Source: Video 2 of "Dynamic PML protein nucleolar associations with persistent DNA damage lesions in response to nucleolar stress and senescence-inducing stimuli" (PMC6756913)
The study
The authors treat human non-cancerous cells with doxorubicin, a topoisomerase II inhibitor, at a senescence-inducing dose, and use live imaging and super-resolution microscopy to study where the PML protein lies relative to the nucleolus.

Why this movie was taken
The identification is uncertain. The text cites Video 2 with 3-D structured illumination reconstructions, but this small, noisy, 13-frame file looks more like one of the live time-lapse recordings (probably from Videos 4-7). If so, it shows an RPE-1 hTERT cell (immortalized retinal pigment epithelium) stably expressing EGFP-PML IV, shown in grey, in 0.75 µM doxorubicin. Brightness reports the tagged PML; this line carries no nucleolar or DNA marker. Cells were filmed on a widefield DeltaVision system (40x objective, 37°C) in sessions covering 2-24, 24-48 and 48-72 h after drug addition. Single greyscale panel; no clock or scale bar is visible in the supplied frames, and the frame interval is not given.

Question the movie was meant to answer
Does the distribution of EGFP-PML in the cell change during doxorubicin exposure, and if so, where and how?

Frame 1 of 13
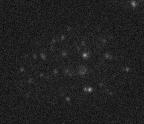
The cell keeps most of its visible EGFP-PML IV in PML nuclear bodies, if this is indeed the RPE-1 live recording. About twenty compact foci lie scattered over what is probably one nucleus, although no DNA marker confirms its edge. In other work, PML self-assembles through its RBCC domain into a SUMO-rich shell that recruits partners such as SP100 and DAXX, and exchanges with a dilute nucleoplasmic pool. The bodies here differ in PML content: one near the centre and one member of a close pair are much brighter than the rest of the group, though depth of focus also affects brightness. A similarly bright focus stands apart at the upper corner.

Doxorubicin traps topoisomerase II on cut DNA, causing breaks and disturbing transcription, including that of ribosomal DNA. The experiment asks whether this stress draws PML out of its usual bodies and toward the nucleolus, from which it is normally largely excluded.

One structure already differs from the compact foci: between the brightest body and the close pair, PML forms a wider, dim patch with a hint of a rim. It could be PML coating a round nucleolar surface, or a large body out of focus. Without a nucleolar marker or known drug time, I leave this open; its later shape should help decide.

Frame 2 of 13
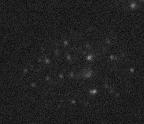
The nucleus is probably moving and turning slightly while its PML bodies keep their places within it. Nearly all the foci, including the brightest body and the close pair, shift the same way by a similar distance. Small differences between top and bottom fit a slight rotation, although deformation could contribute. This supports my reading of one nucleus, in which chromatin probably holds the bodies in place. The bright focus near the upper corner does not share the motion, so it more likely belongs to a neighbouring cell.

The wide, dim PML patch travels with the group, so it is probably nuclear too. It now looks less round, with a stronger edge away from the neighbouring dim focus and a faint haze reaching back toward that focus. PML spreading along a nucleolar border could look like this, but so could a focus change or image compression. The bodies show no clear merging or loss of PML, and their small brightness changes are within flicker.

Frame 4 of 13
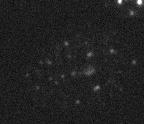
The nucleus is now clearly rotating, carrying its PML bodies with it: those at one end swing up while those at the opposite end swing down, a turn of about six degrees over two intervals. This strengthens the earlier suggestion of rotation. In other cultured cells, cytoskeletal forces acting through the nuclear envelope turn nuclei this way; that is probably the cause here. The close pair tilts more than the whole nucleus and its gap blurs, so its members may be shifting locally, but fusion is not resolved.

The wide PML patch turns with the nucleus and stays diffuse beside bodies that remain compact, so it is unlikely to be just one ordinary body slightly out of focus. It looks rounder, then brighter along its lower edge, with a faint trail toward the neighbouring focus. Its total signal rises by about a quarter to a third, mostly in the second interval, while the brightest body dims, so PML may be starting to collect here. PML partly covering a nucleolus would fit, although the exact outline is near the noise.

Much brighter foci enter at the upper corner, supporting a separate neighbouring cell, probably one expressing more EGFP-PML.

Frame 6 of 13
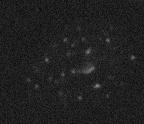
The wide PML patch is resolving into a crescent, the clearest change in PML distribution so far. Its lower edge first condenses into an oblique band, then becomes a sharper, curved strip concave toward the brightest body, with weak haze in the hollow and a faint tail toward the neighbouring focus. Its total PML signal also rises by about a quarter over the two intervals, while most compact bodies stay level. Better focus alone would sharpen the edge without adding much light, so PML is probably gathering on one side of a rounded object, although tilt or depth may help reveal the edge. Elsewhere, doxorubicin makes PML accumulate as bowls around the nucleolar caps that form when RNA polymerase I is inhibited [PMC11466457], so a bowl at a nucleolus is the best candidate, but unproven without a marker.

Most PML bodies remain compact. The upper outer body moves farther than its neighbours, so rigid rotation alone no longer suffices; local chromatin motion or nuclear deformation may contribute. The close pair blurs into one spot, then looks elongated again, arguing against completed fusion. The neighbouring cell's bright foci leave the corner.

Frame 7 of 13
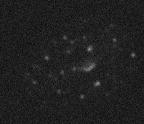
PML keeps the crescent it formed, which makes a passing focus flicker less likely. The curved strip is again concave toward the brightest body, with faint haze in its hollow, and travels with the surrounding bodies. PML therefore probably lines one face of a rounded nuclear object, still best guessed as a nucleolus. The crescent's length is nearly unchanged but its total PML signal creeps up by about a tenth, a small step in the same direction as the earlier rise, so recruitment is probably continuing. Its beaded look is within compression texture, and the tail toward the neighbouring focus is weak and patchy, so I can't say that PML flows along it.

Most of the nucleus now shifts together, with little clear rotation. The upper outer body again breaks from the group, moving much farther sideways, toward the outermost body. A second departure favours real local mobility, through chromatin rearrangement or nuclear deformation, if I am following the same body. The close pair remains one spot with a shoulder, so fusion stays unresolved, and the fading of dim bodies on the far side could be depth.

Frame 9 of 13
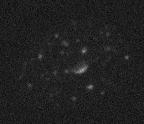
PML now makes the crescent the strongest structure in the nucleus. It is blurred and flared midway through the interval, then regains a smooth, brighter convex edge with haze inside its hollow. Its total PML signal rises in both steps, including the blurred one, by about a quarter overall, while the brightest body stays level. Neither a global brightness change nor sharper focus explains that easily, so PML is probably accumulating on this face. It keeps facing the brightest body through four frames, which fits a stable coat on a rounded object, probably a nucleolus. The tail toward the neighbouring focus shows more clearly midway, then weakens, so I don't count it as a PML bridge.

The nucleus mostly drifts as a unit, with slight deformation. Where I tracked one mobile upper outer body, two dim foci now lie farther apart. It may have split, but a fainter focus already lay beneath it, so my earlier case for real local mobility is weaker: I may have confused bodies entering and leaving focus. The fading far-side bodies and brightening focus below the close pair also fit changing depth. The pair is still one elongated spot.

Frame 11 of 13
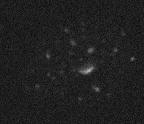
PML keeps loading onto one side of the rounded object and probably rearranges along it. The crescent's total PML signal rises by another fifth to a quarter while the brightest body gains none, so recruitment is the likelier reading than focus. The crescent narrows into a smooth arc with a thin tail, then settles as a more symmetric bowl, its tail-side end turned up and haze still filling the hollow. Its axis swings by roughly seven degrees while the surrounding bodies turn only slightly, but uneven filling of the rim could shift the axis as much as a tilt of the object. The neighbouring focus fades as the tail comes and goes, which could mean absorption into the coat, but loss of focus explains it equally well. The brightest body broadens and its peak dims, suggesting a depth change.

The nucleus barely moves, then shifts as a unit. The upper outer body again outruns the group while the body beneath it keeps pace, partly restoring the case for local mobility. An upper body on the opposite side also departs, so deformation may contribute. The close pair shows its shoulder again, arguing against completed fusion.

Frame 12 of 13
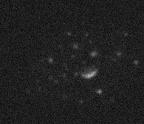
PML goes on accumulating on the same face of the rounded object: the cap's total signal rises by about another tenth while most bodies stay level, and it moves with the surrounding bodies as the nucleus shifts almost as a unit. The coat keeps its bowl shape and roughly the same orientation, so the earlier swing isn't continuing. Its rim is somewhat thicker and more even, and faint haze in the hollow hints at PML on the object's upper side. That fits a cup seen obliquely, probably over a nucleolus, but a full shell isn't resolved and focus could alter its outline.

The neighbouring focus reappears as a separate dim spot with a gap before the cap, so its earlier fading was probably loss of focus rather than absorption into the coat.

The upper outer body now lags behind the group's downward shift, so it again moves independently, if I am following the same body. The close pair has nearly lost its shoulder, but that shoulder has come and gone before, so I don't call this fusion.

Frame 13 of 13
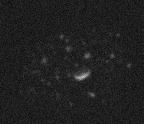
PML ends the movie still held in a cap on one side of the rounded object, which travels with the nucleus as nearly all the bodies shift together. The cap gains a little more PML, reaching its highest total signal, and is smoother and more continuous. It keeps almost the same tilt and encloses a faint haze with a weak upper edge. That favours an uneven coat over a nucleolus-like object, thick on one face and thin elsewhere, but closure is near the noise. The neighbouring focus stays dim and keeps its distance, so I still see no transfer into the cap.

The close pair is clearly elongated again, weakening any case for fusion. The upper outer body now stays nearer the group's motion, so its local mobility remains modest evidence.

Across the movie, the cap's PML signal climbs nearly step by step to at least three times its starting level, while the brightest body falls by only about a tenth and the compact bodies together lose roughly a third. The steadiness of the climb favours local recruitment, probably at a nucleolus, over chance focus or reorientation. Without a nucleolar marker or clock, neither site nor drug timing is established.

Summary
PML normally concentrates in nuclear bodies, exchanging with a dilute nucleoplasmic pool. In other work on RPE-1 cells, doxorubicin breaks ribosomal DNA and inhibits RNA polymerase I, and diffuse PML then gathers around nucleolar caps as a "bowl" that can extend into a funnel or wrap the whole nucleolus as a balloon [PMC11466457]. Times are frame numbers only, since neither the interval nor the drug time is known.

In frame 1, about twenty foci and one wide, dim patch probably share a nucleus. By frame 4 the nucleus has turned about eight degrees, carrying its bodies, and PML is stronger along the patch's lower edge. By frames 6-7 PML forms a crescent on one face of a rounded object, probably a nucleolus. The crescent becomes the strongest structure by frames 8-9, then a bowl by frame 11. In frame 13 it is a smooth, bright cap with faint haze in its hollow and a weak opposite edge. Its total signal rises almost step by step, to at least three times the starting level. Most bodies stay compact, some dim or vanish, and none visibly joins the cap.

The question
The movie answers partly. EGFP-PML distribution changes at one site: a diffuse patch (frames 1-4) becomes a crescent (6-7), then a brighter cap (9-13). The cap's signal climbs nearly steadily, even through a blurred frame, while the brightest body falls by only about a tenth. A general brightness change, passing flicker or sharper focus is therefore unlikely, and local PML recruitment is the best reading, although tilt or depth may still alter the apparent shape.

The nucleolar location is inferred from shape and comparison. A companion recording from the study (Video 4) with the same frame size and count shows another cell's dim patch growing into a similar cap. In two others (Videos 3 and 5) PML structures abut or partly wrap a large round body carrying a second label, probably a nucleolar marker. Without a clock, nucleolar marker or untreated cell here, this movie cannot show that doxorubicin caused the change or how fast it occurred.

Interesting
1. PML coats the object unevenly, keeping its thick side away from the brightest body from frame 6 to 13. That face may be a nucleolar cap of segregated ribosomal DNA: elsewhere, recognition of the cap needs PML's SUMO-interacting motif and exon 8b, found only in the PML IV isoform [PMC11466457], the isoform tagged in the presumed cell line. I am confident of the asymmetry, moderately so of the cause. Z-stacks with nucleolar and UBF markers would test it.

2. The cap brightens while signal in the compact foci falls by roughly a third and the nucleus-wide total stays about level. PML may therefore move to the cap by exchange from bodies and the nucleoplasm rather than by whole-body fusion. I have low to moderate confidence, because focus and bleaching also dim bodies. Photoconverting PML in single bodies, or bleaching the cap, would trace the supply.

3. The close pair tilts one way in frames 2-9 and the opposite way in frames 10, 11 and 13, far more than the nucleus turns, yet it stays elongated in most frames. Two tethered bodies may pivot locally without fusing. Confidence is low to moderate, since the pair is barely resolved and relative focus could shift. Faster three-dimensional imaging with labelled chromatin would distinguish these.

